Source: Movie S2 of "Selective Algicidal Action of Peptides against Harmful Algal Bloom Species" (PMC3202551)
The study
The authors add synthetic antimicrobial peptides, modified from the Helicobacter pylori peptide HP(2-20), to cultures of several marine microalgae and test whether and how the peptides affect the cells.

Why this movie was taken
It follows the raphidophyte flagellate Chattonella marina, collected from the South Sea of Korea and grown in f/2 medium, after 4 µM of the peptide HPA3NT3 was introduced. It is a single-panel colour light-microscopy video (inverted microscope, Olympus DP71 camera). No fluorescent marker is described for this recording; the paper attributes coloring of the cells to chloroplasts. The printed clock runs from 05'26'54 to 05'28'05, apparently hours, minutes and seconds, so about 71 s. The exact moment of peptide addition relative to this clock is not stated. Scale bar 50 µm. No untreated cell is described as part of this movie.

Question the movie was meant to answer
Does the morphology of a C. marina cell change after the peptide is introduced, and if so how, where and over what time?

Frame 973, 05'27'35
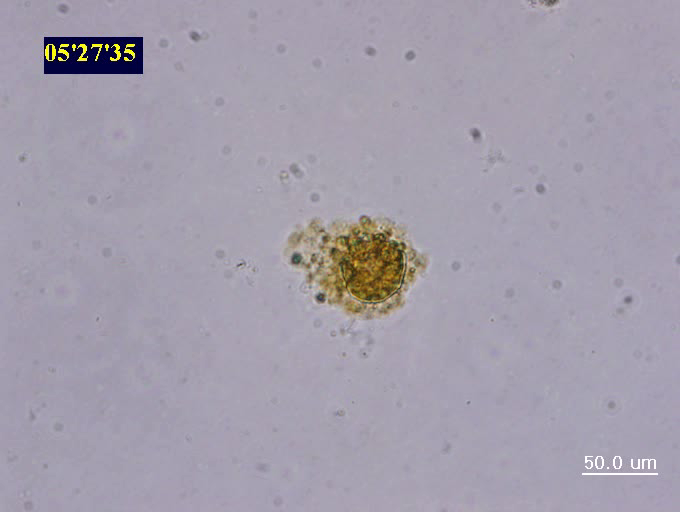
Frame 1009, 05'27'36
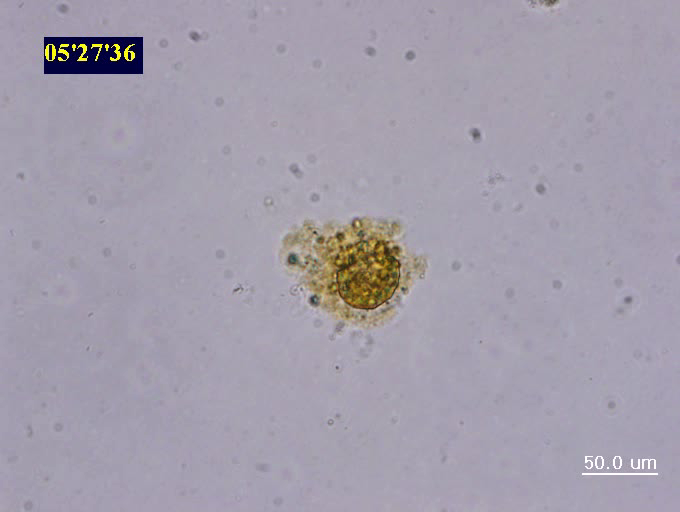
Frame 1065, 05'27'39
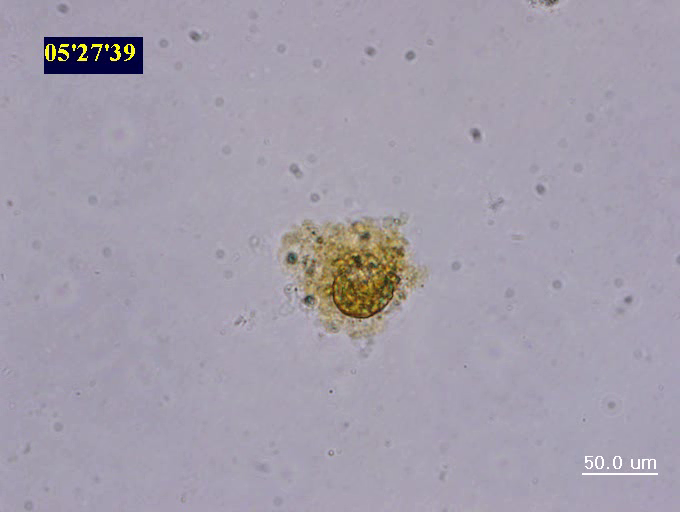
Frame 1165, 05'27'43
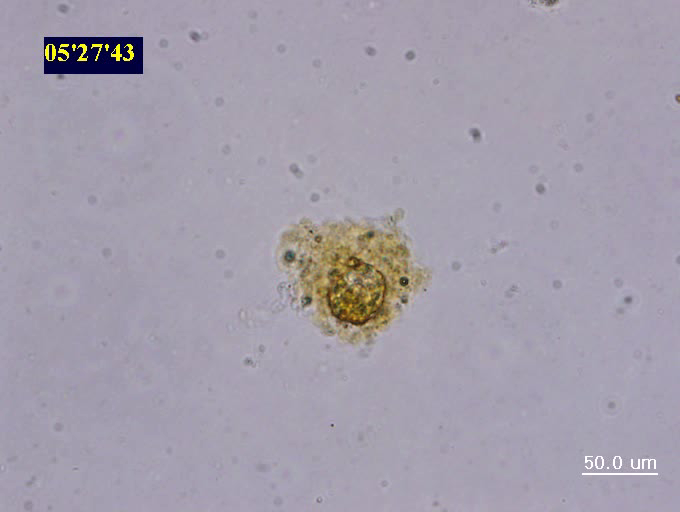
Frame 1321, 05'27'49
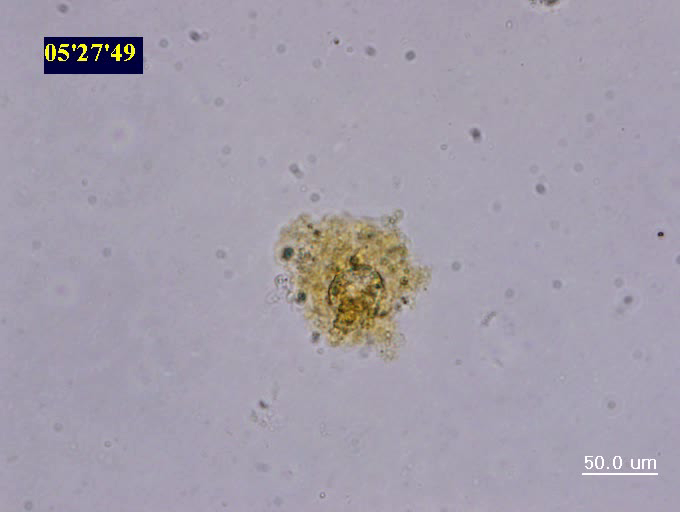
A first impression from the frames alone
The open core seems to regain a closed outline within seconds, as if a sub-protoplast were re-forming a boundary. Seen: at 05'27'37-39 the core is a cup whose rim is lost on one side. At 05'27'43-47 a nearly continuous contour encloses a smaller body, before it ruptures again at 05'27'48-49. Established: extruded cytoplasm of some giant-celled algae can rebuild a bounding membrane, and many cells patch wounds by vesicle fusion. Inference: the dying cell may be resealing even as the peptide destroys it. An inner compartment unmasked as chloroplasts fell away, or a focus shift, could look the same.

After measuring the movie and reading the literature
Dying alga's core looks resealed, possibly just unmasked
In the one peptide-treated algal cell filmed, a core that had burst open gains a smooth but incomplete outline within a few seconds; the outline lies inside the old wall, so it looks more like an inner surface being uncovered than a wound closing, though no test in the movie can settle this.

No dye or focal series exists for this event, so whether the outline is a membrane, and why it appears, is untested. What follows concerns one cell and one episode (1 of 1); Movie S1 cannot test it.

As this Chattonella cell lyses, its remainder becomes a cup, walled below and at the sides, with chloroplasts pouring out at the top. Seconds later a smooth line bounds most of a smaller body, which then breaks up. The first reader saw this correctly, but closure is not demonstrated. The right side does gain a line (0.15 of rays at frame 1084, 1.0 at 1156-1252), yet the upper left stays at or below 0.42 and the top line fades around 1130-1190 before returning. My line measure also misses a visibly complete earlier outline, so gaps are not proven either.

Did the cell reseal? If torn edges grew together, the line should extend from the remaining wall. Instead a line at the top (280-295 degrees) exceeds every debris control during the cup stage, in bins starting at 1048-1060, while the lower-right wall is still sharp. On the lower right, an outer edge at 31-34 px and an inner line at 28-30 px are both present at 1096-1131, so the new line lies 2-3 µm inside the old boundary, though detached lumps may contribute. The line surrounds a pale patch that had been clearing since before the cup formed (optical density 0.85 to 0.30, lower core steady near 0.83).

This favours an inner surface being uncovered as its coat is stripped. By eye the same happened one layer out at frames 913-949, and the paper's Figs 5A and S1B show peripheral chloroplasts and smooth-edged inner bodies in C. marina.

Evidence against my reading: no top line exceeds the control before 1036; the line weakens mid-stage; the upper-right wall was already moving outward from 1048; the order of appearance is not strictly monotonic. Passive edge retraction, or rotation of the core, which sinks about 20 px, remain possible. A stage shift does not. Pigment in the dense core keeps falling, but a fixed disc shows slowing, so leakage is undecided.

The source skips this stage: Fig 2 goes from 44.3 to 63.6 s, and its SYTOX data are bulk and from other species. The nearest opened case of real rebuilding, Bryopsis, takes 10-20 minutes. Resealing is unsupported, not disproved; unmasking explains somewhat more.

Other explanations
Passive retraction or rounding-up of torn edges, about 0.22. For: the left edge moves in from about 30 to 23 px between 1165 and 1250; smooth line on a fresh surface. Against: two boundaries measured at 10-20 deg; top line not next to the remaining right wall. The order of appearance (280-295 deg about 1048-1060; 320 about 1084; 345-350 about 1096; 330-340 about 1108; 10-20 about 1096-1120) broadly runs top to right but is not strictly monotonic, so it only weakly disfavours edges growing together.
Active resealing or new membrane, about 0.10. For: smooth line on a fresh surface that later ruptures; no top line above null before about 1036. Against: persistent weak upper left; dense-core pigment signal falls without plateau (2462, 1699, 1128, 937 at 1036, 1132, 1252, 1324). That is weak evidence: the threshold mixes loss and spreading, and a fixed-size disc shows slowing during the outlined stage (1352 to 1273 over 1159-1261), which would fit partial retention.
Focus or rotation, about 0.13. Background shift at most 0.05 px and background sharpness nearly flat exclude a stage shift and argue against a large refocus; the core itself moves about 20 px down, so rotation or sinking is not excluded and could explain the fading and return of the top line.
Video artefact: no duplicated frames among those decoded; very unlikely.

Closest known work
Nearest opened: PMC3202551 (source): same cell; reports lysis and loss of a membrane layer, not an outline reappearing. What is left as new is only the description of this 46-55 s stage in one cell.
PMC3252328 (opened, passages): Bryopsis protoplasts are membraneless in seawater for 10-20 min, then rebuild membrane and wall, citing Kim et al. 2001 (not opened). Same: bounded body from a disrupted alga. Differs: viable, minutes not seconds, green alga, no peptide.
PMC9748430 (opened, passages): surfactins on Heterosigma; membrane ruptures, plastids spill, cell collapses; video included but not viewed; no bounded intermediate in passages read.
PMC11387490 (search abstract only): repair of pore-forming-toxin wounds in eukaryotic cells. PMC7591879 (search abstract only): dinoflagellate covering shed, living cell forms a cyst.

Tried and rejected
Circle fit plus closed-path tracking: saturated by chloroplast granules, not used. Whole-outline coverage: fails on the visibly complete early outline, downgraded. Sector-averaged search for two lines (345-15 deg): only the inner line from 1108; per-ray edge-plus-line test then found both at 10-20 deg. My first claim that the right wall breaks as one event near 1072, and that appearance order is cleanly opposite to rim growth, did not survive checks and was narrowed. Dense-core pigment as leak test: ambiguous.

